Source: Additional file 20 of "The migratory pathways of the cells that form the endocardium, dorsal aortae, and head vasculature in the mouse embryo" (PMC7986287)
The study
The authors use fluorescent reporter mice, with live and fixed 3D imaging, to ask where the cells that form the embryo's first circulatory system come from.

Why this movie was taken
It gives an overall view of cell movement, alongside manual tracks of selected cells in other movies. A live, unoperated E7.5 embryo, homozygous for Tal1-cerulean, was imaged by light sheet from one angle. Red is nuclear-targeted cerulean made with Tal1, a marker of blood and blood-vessel progenitors. Tracks from automated tracking are overlaid as lines; the white dots are probably the tracked spots (not explained). Tracks show total displacement and do not separate cell migration from tissue growth and movement. The stage was moved to follow the growing embryo and the series registered afterwards. Single panel, 3D rendering; A = anterior, P = posterior, DA = dorsal aortae. Coloured outlines labelled endocardium and DA are drawn annotations. One volume every 11 min for 9 h 43 min; clock at bottom right. Scale bar 70 µm.

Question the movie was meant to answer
How do Tal1-positive cells move over this period, in which directions, and does this differ between regions of the embryo?

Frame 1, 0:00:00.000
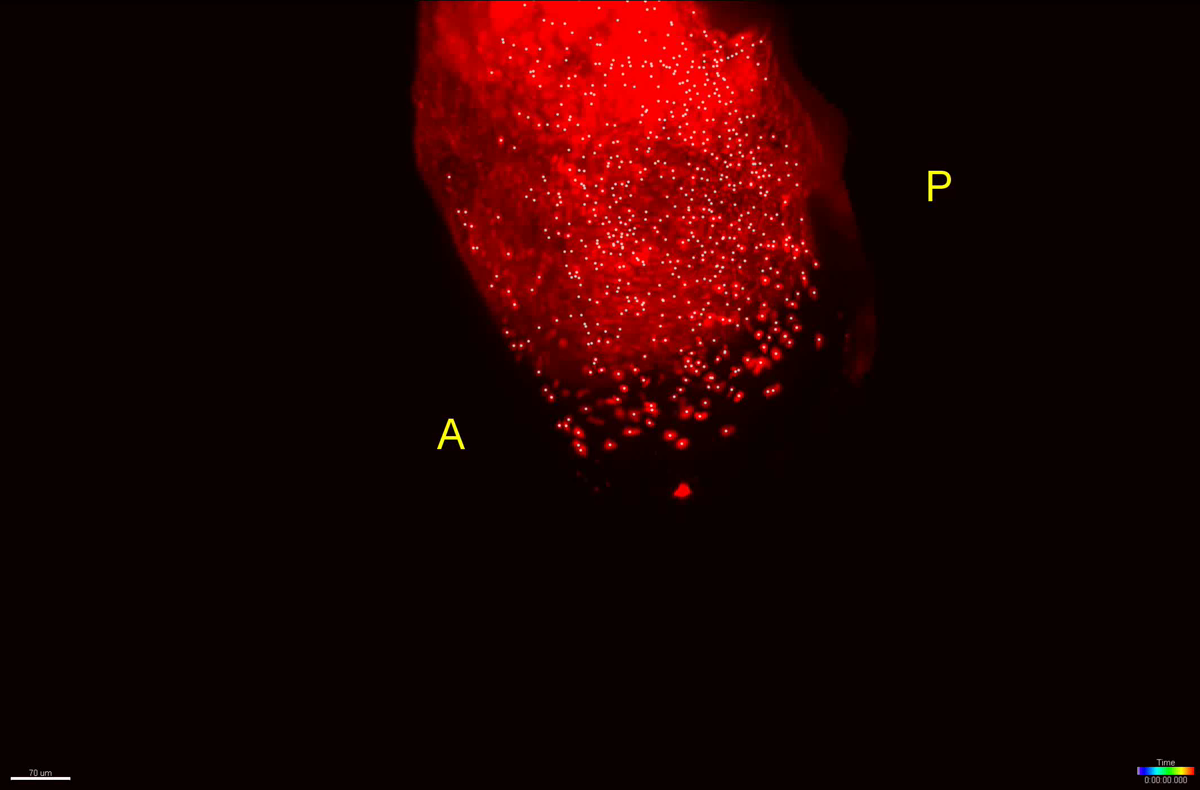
The embryo is laying down its first circulatory system, and its Tal1-positive progenitors already span the yolk sac region and part of the embryo proper. From other work, mesoderm leaves the posterior primitive streak and spreads into the extraembryonic tissues and forward within the embryo. Some of these cells switch on Tal1, a transcription factor of blood and endothelial progenitors. In the yolk sac they form blood islands, while in the embryo angioblasts form the endocardium and paired dorsal aortae. How many of those angioblasts arise in place and how many come in from extraembryonic mesoderm is unsettled; lineage tracing in mouse and live imaging in birds support some extraembryonic contribution (PMC5400512).

The nuclear reporter shows where such cells are, and tracking will ask whether their direction of travel differs between regions. Displacement alone will not show whether a cell crawls or is carried by growing tissue.

At this starting point the signal is strongest proximally, probably in the blood-forming yolk sac. Out-of-focus light and autofluorescence may add to that haze, so brightness there is not a direct measure of Tal1. Toward the distal embryo the haze gives way to separate nuclei, spaced as individual cells or small clusters from the anterior to the posterior side. These are probably angioblasts not yet joined into vessels. The distal tip is nearly free of Tal1-positive cells, and no endocardial or aortic pattern is recognisable from this side.

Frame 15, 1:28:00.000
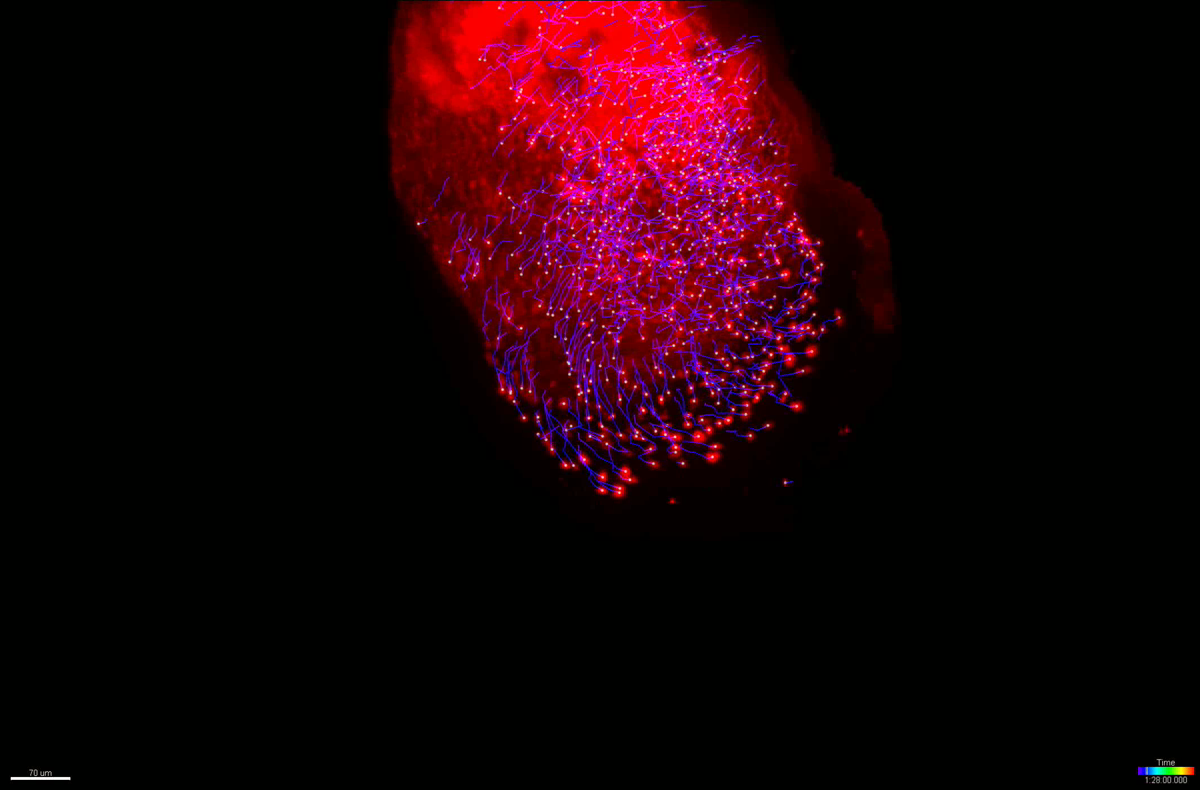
The Tal1-positive population is spreading distally as a sheet, and its direction of travel already differs by region. On the anterior side, neighbouring nuclei trace long, nearly parallel paths distally, the longest roughly 60–80 µm in 88 minutes. Along the distal border nuclei run obliquely, about 50 µm distally and often as far toward the posterior side. At the posterior margin nuclei move outward by about 20–30 µm and slip slightly proximally rather than distally. In the middle of the population, paths are shorter and more mixed.

Anterior cells going distally, distal cells going posteriorly and posterior cells edging proximally is what a slow turn of the whole embryo, by some six degrees, would give, so rotation probably contributes. Rotation alone would not broaden the embryo's outline or lengthen the distances between regions, so growing tissue probably also carries cells outward. Active angioblast migration may be superimposed, but neighbours moving together cannot separate these.

The distal nuclei now form a clearer arc from anterior to posterior, yet remain individually spaced, with no recognisable endocardial or aortic pattern.

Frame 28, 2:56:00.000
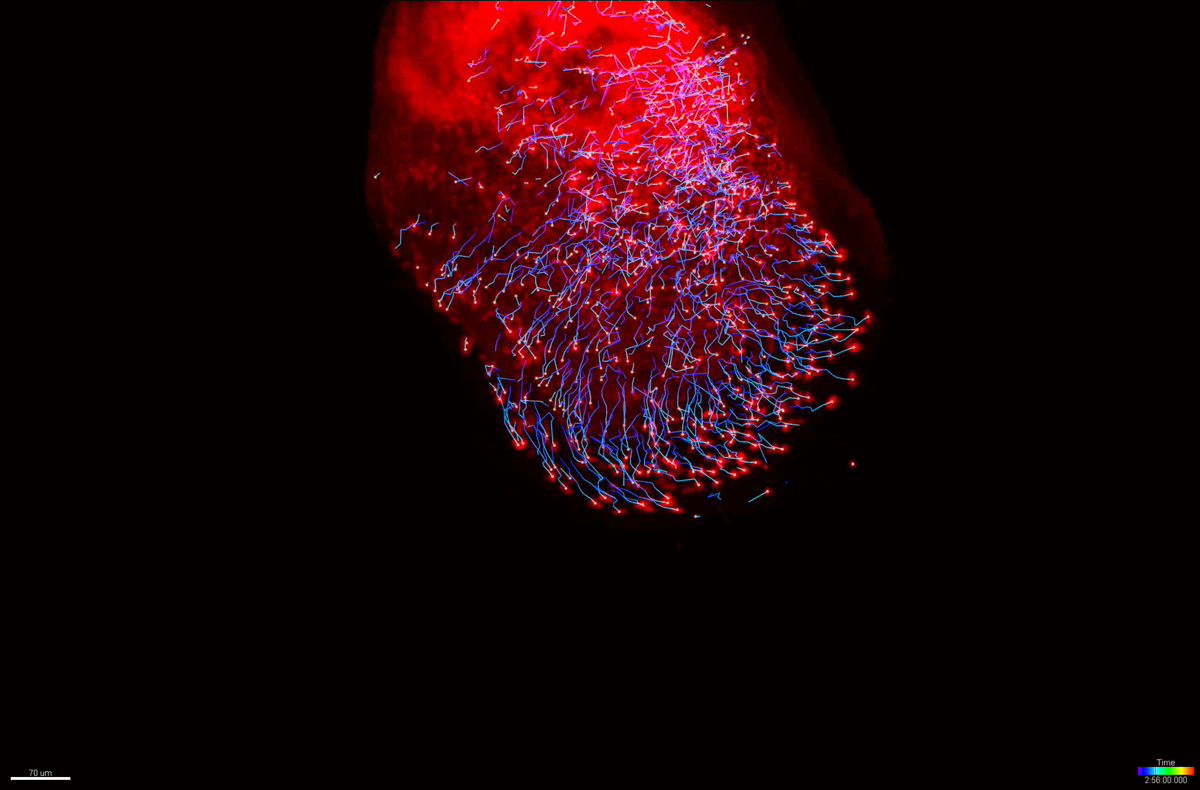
The Tal1-positive population keeps spreading as a fan, and its distal part keeps slanting toward the posterior side. Nuclei along the anterior-distal border run mainly distally, about 45 µm in these 88 minutes, and their paths curve posteriorly near the tip. The lowest ones move about 20–45 µm sideways while the border itself advances only about 25 µm. Posterior-margin nuclei now move almost straight outward by about 40–50 µm, and a more proximal anterior group moves mostly distally, so a single drift or rotation cannot explain all of it.

Neighbours keep their order and spacing along these curved paths, and distances grow by nearly a tenth both along and across the embryo, which suits carriage by expanding, reshaping mesoderm. Slow embryo rotation probably adds to the sideways part, and collective angioblast migration remains possible.

In the proximal, probably yolk sac, region, tracks are short and zigzag with little net direction. Cells there may be locally retained, and in other mouse embryos extraembryonic mesoderm cells do wander with little net displacement (PMC6450669), but mislinked tracks in dense, hazy signal could look the same.

Distal nuclei remain separate, so regional movement is evident before any recognisable endocardial or aortic pattern.

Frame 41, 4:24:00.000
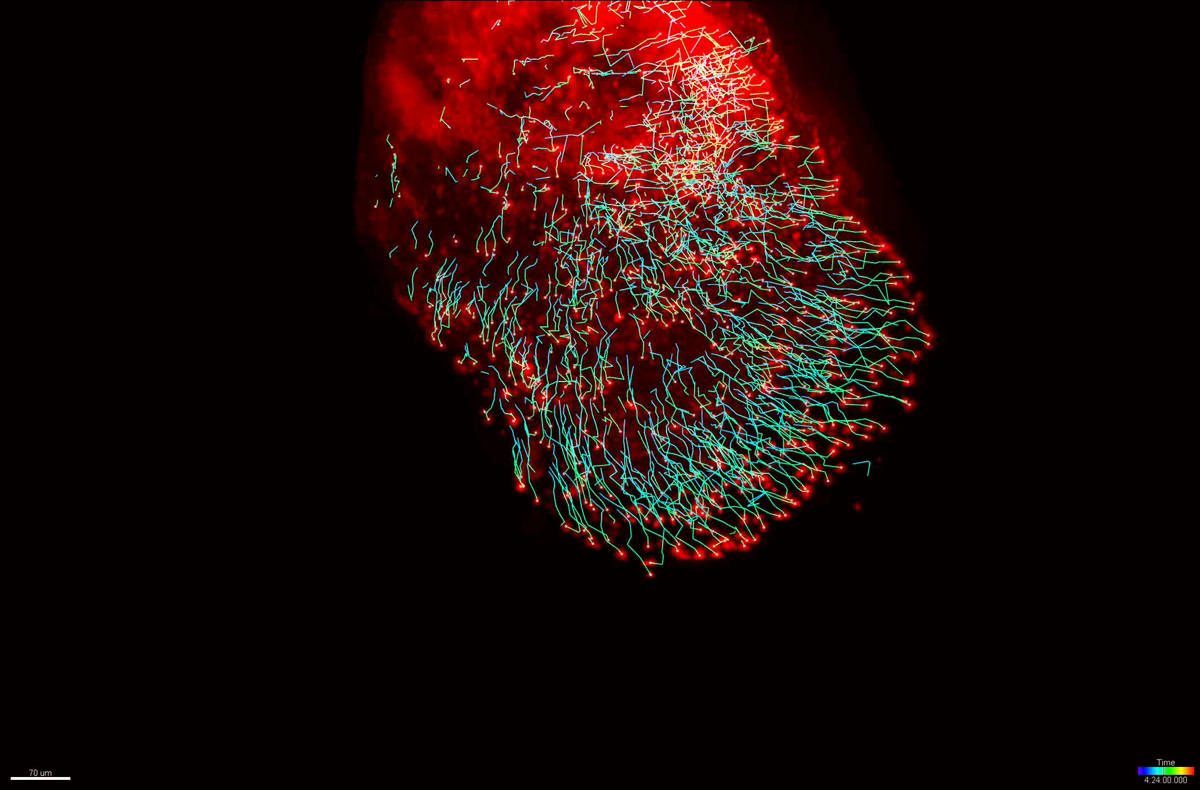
The Tal1-positive population is now expanding mainly distally and posteriorly, and its margin advances faster than before. Over these 88 minutes the posterior border moves about 70 µm and the distal border about 60 µm, while the upper anterior border hardly shifts. Distal nuclei still slant posteriorly, by some 45 µm, whereas anterior-distal nuclei head mostly distally. Distances within the population grow by about 13–15% both along and across the embryo, the strongest stretch so far, while the turning of the whole embryo slows. Growth of the underlying tissue therefore probably explains more of the outward movement than rotation does.

Paths fan out from a central zone that becomes sparser in tracked nuclei, as expected if growing tissue stretches beneath them and carries neighbours apart. Outward angioblast migration could thin the centre too.

Along the distal-posterior border, nuclei lie closer together in an almost continuous rim. They may be gathering, but tissue curving away at the edge would also crowd them in projection, so this is not yet a vessel. Proximal tracks remain jagged and locally disordered.

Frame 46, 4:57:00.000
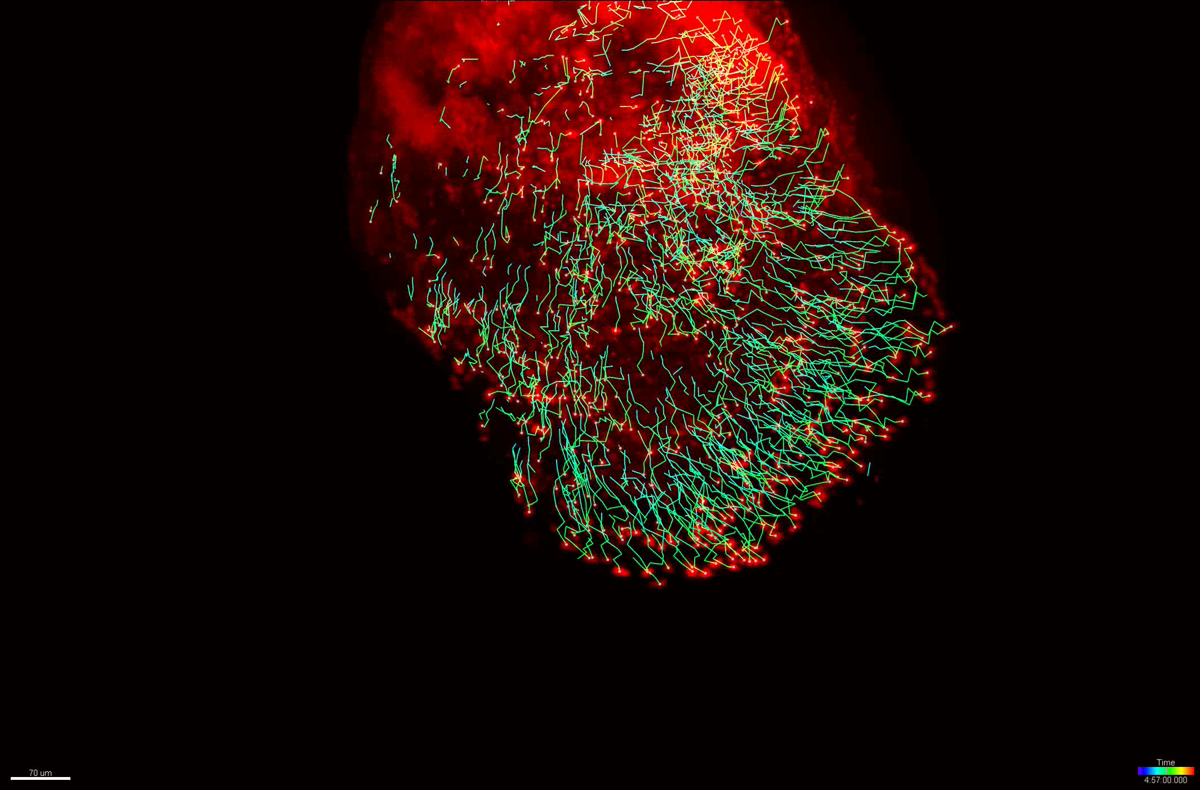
The Tal1-positive population keeps expanding, with the farthest posterior nuclei advancing about 20–25 µm in 33 minutes, close to their earlier pace, while the distal border gains about 10–15 µm and the upper anterior border barely shifts.

The kinks in the tracks come from one 11-minute step before 4:35. Nuclei across the posterior side slip about 20 µm proximally together, distal nuclei shift slightly anteriorly while still moving distally, and anterior nuclei hardly move; outward movement then resumes. Angioblasts changing course independently would not keep such an order. A brief rotation or tilt of the whole embryo, or a registration error, is likelier.

Gaps now interrupt the almost continuous distal rim noted earlier, leaving short groups and separate nuclei. It is therefore not a connected vessel, though a loose row of gathering angioblasts remains possible. At the indentation in the anterior-distal border, several nuclei now form a short row, with sideways final track steps. Local tissue folding or regrouping angioblasts could produce this, but it is not yet recognisable endocardium.

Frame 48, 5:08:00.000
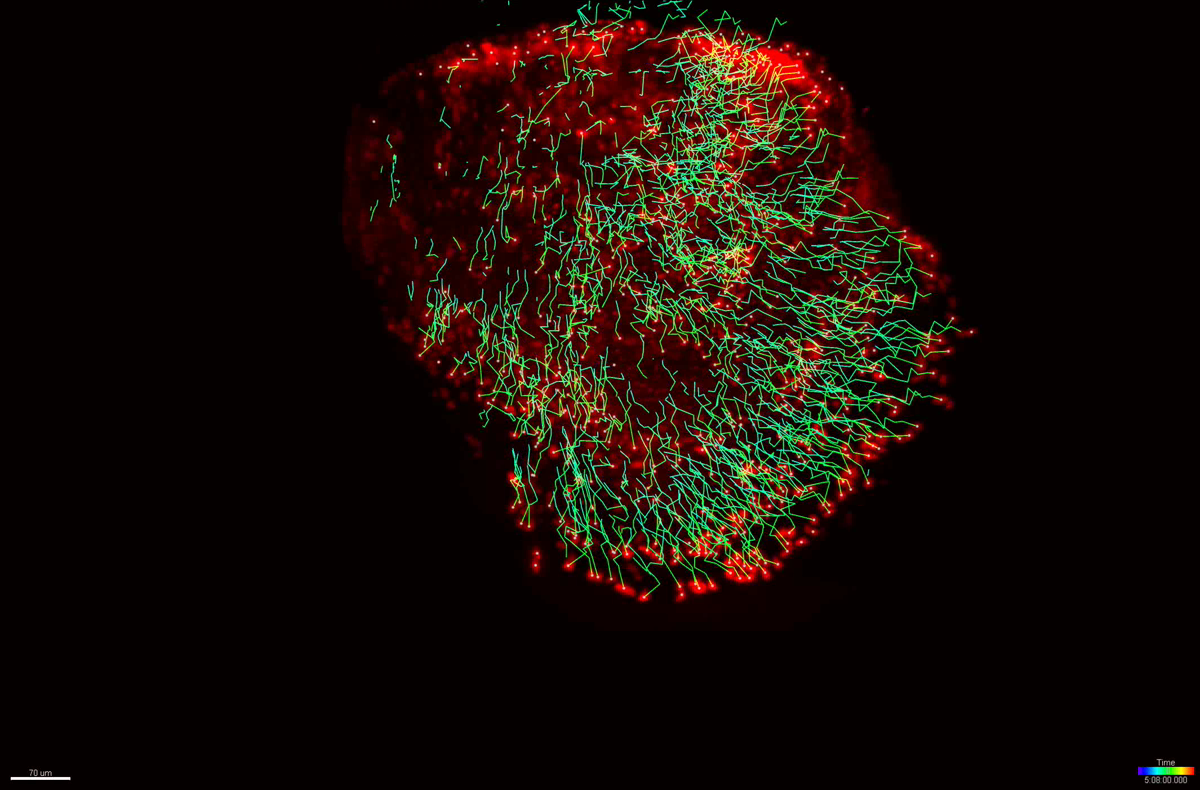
The Tal1-positive population keeps expanding distally and posteriorly, but the abrupt disappearance of proximal signal is probably not biological. Within one 11-minute step the bright proximal zone vanishes and old tracks are left beyond the new edge, while neighbouring cells keep their arrangement. A collapsing yolk sac should have dragged those neighbours, so repositioning of the imaged volume to follow the growing embryo is likelier than cell loss or Tal1 shutdown.

Distal nuclei advance about 15 µm and the farthest posterior ones about 20–25 µm, much faster than in the previous interval. Because many move together, a registration jump at the stage move probably adds to growth, and this is weak evidence for faster migration.

Faint tissue now extends roughly 40 µm past the distal nuclei, so their border is probably not the embryo's own edge. The short row at the anterior-distal indentation has broken into scattered nuclei, so it was not stable endocardial assembly.

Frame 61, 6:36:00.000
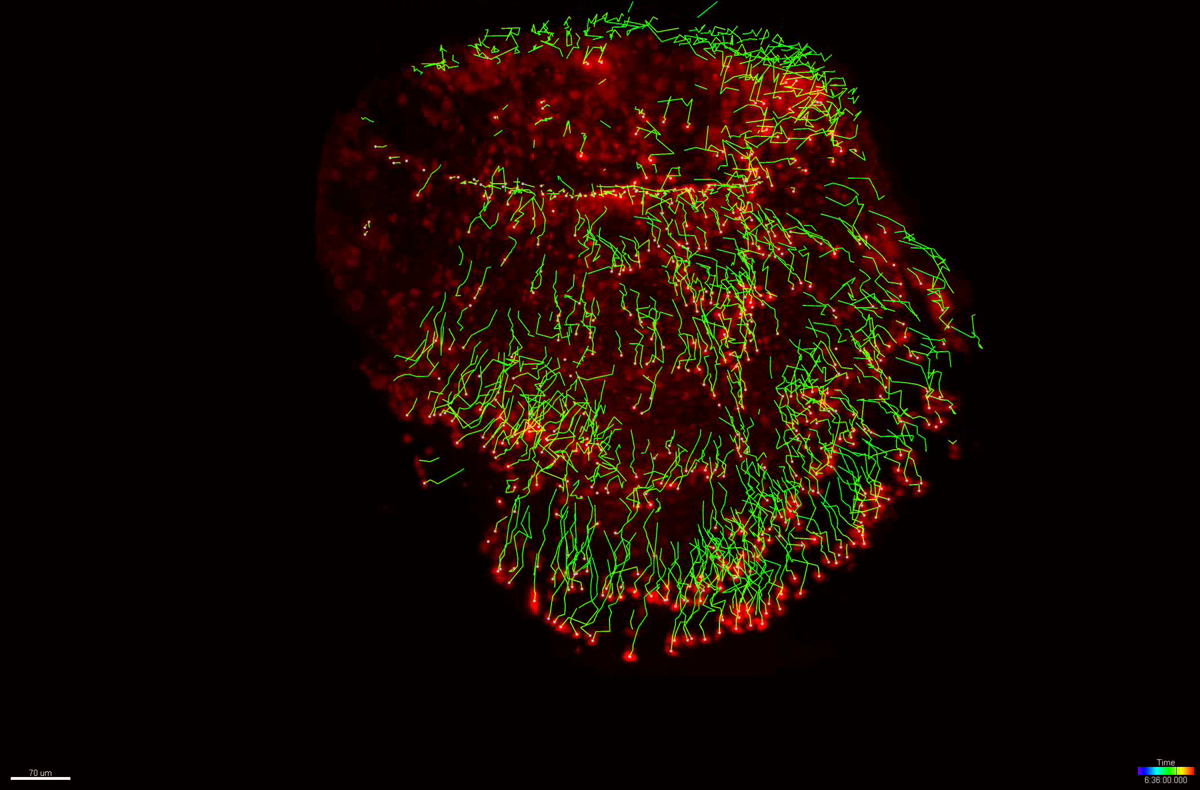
The Tal1-positive population now extends mainly distally, reversing the posterior lead seen just before 5:08. The distal rim advances about 65 µm in 88 minutes, while posterior nuclei gain only about 15 µm outward and shift some 60 µm distally. About half of that posterior shift comes in one 11-minute step before 6:14, when the posterior side moves about 30 µm distally and a little anteriorly together, the distal rim about 12–15 µm and the anterior side less than 10 µm. Such a step suits rotation or tilt of the whole embryo, or repositioning of the volume, better than migration; the steadier remainder suits elongation of the embryo. Meanwhile the proximal anterior wall bulges outward by about 30 µm and the indentation beneath it deepens, so the tissue is changing shape, not just drifting.

Inside the rim, nuclei become patchier. Dense groups with mixed tracks lie near the indentation and on the posterior side, separated by sparse areas, and a narrow central-proximal stream runs distally. Angioblasts may be regrouping there, but overlapping layers could look similar, and no vessel is identifiable.

The thin, smooth row of spots across the proximal region appears at about the same step and is probably a cut edge of the imaged volume, not cells assembling. Stranded tracks beyond the proximal tissue suggest further cropping.

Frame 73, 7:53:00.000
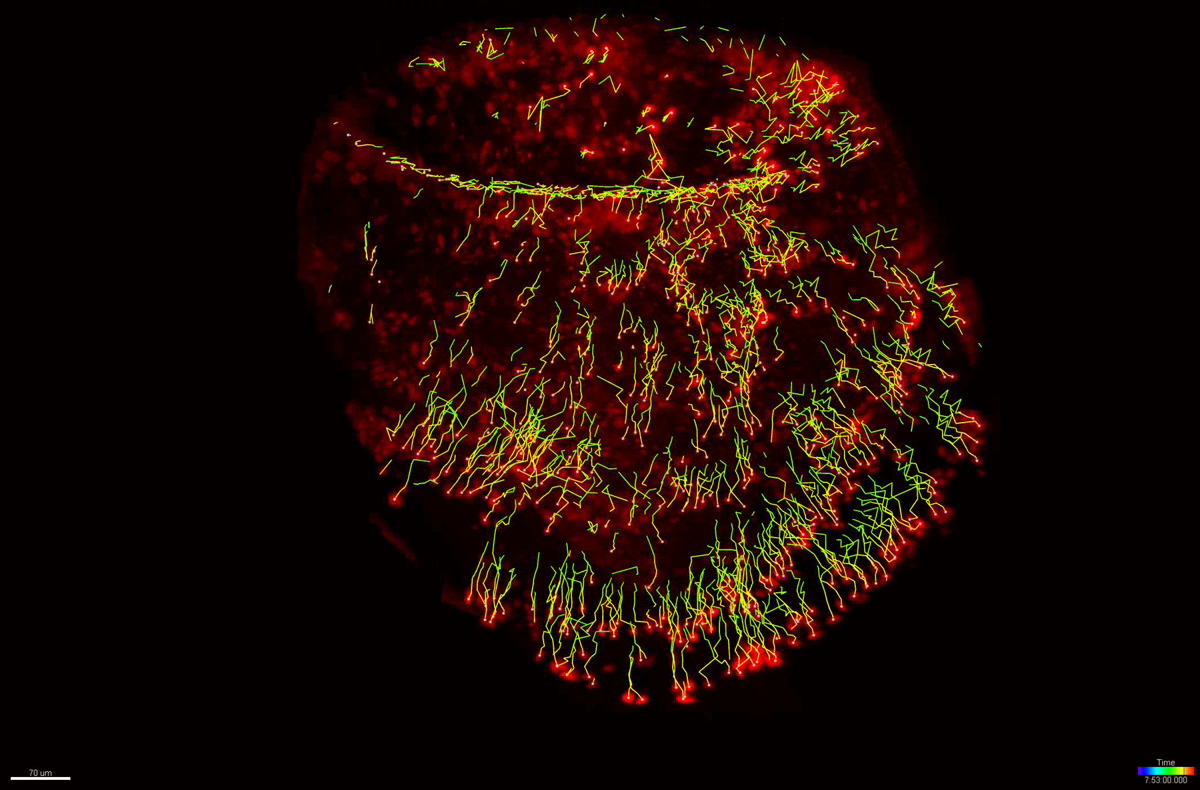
The Tal1-positive population is separating into two arcs as its distal rim outruns the cells behind it. The rim advances about 50 µm in 77 minutes, slightly slower than before, while the lower edge of the inner arc appears to gain much less. A nucleus-poor strip widens between them and continues up the posterior side. Tissue stretching could open this gap, as could angioblasts sorting into separate vascular territories. The arcs may also lie at different depths, and neither is identifiable as endocardium or aorta.

Movement still fans out: the dense anterior group's tracks, mixed earlier, now align anteriorly and distally, while posterior-edge nuclei resume moving outward by about 25–30 µm.

A faint oblique strip appears across the mouth of the anterior indentation. The indentation may therefore be partly Tal1-poor tissue, rather than only the fold I suggested earlier.

Proximally, tracks run sideways along the smooth cut edge, supporting mislinking at a cropped boundary rather than vessel assembly.

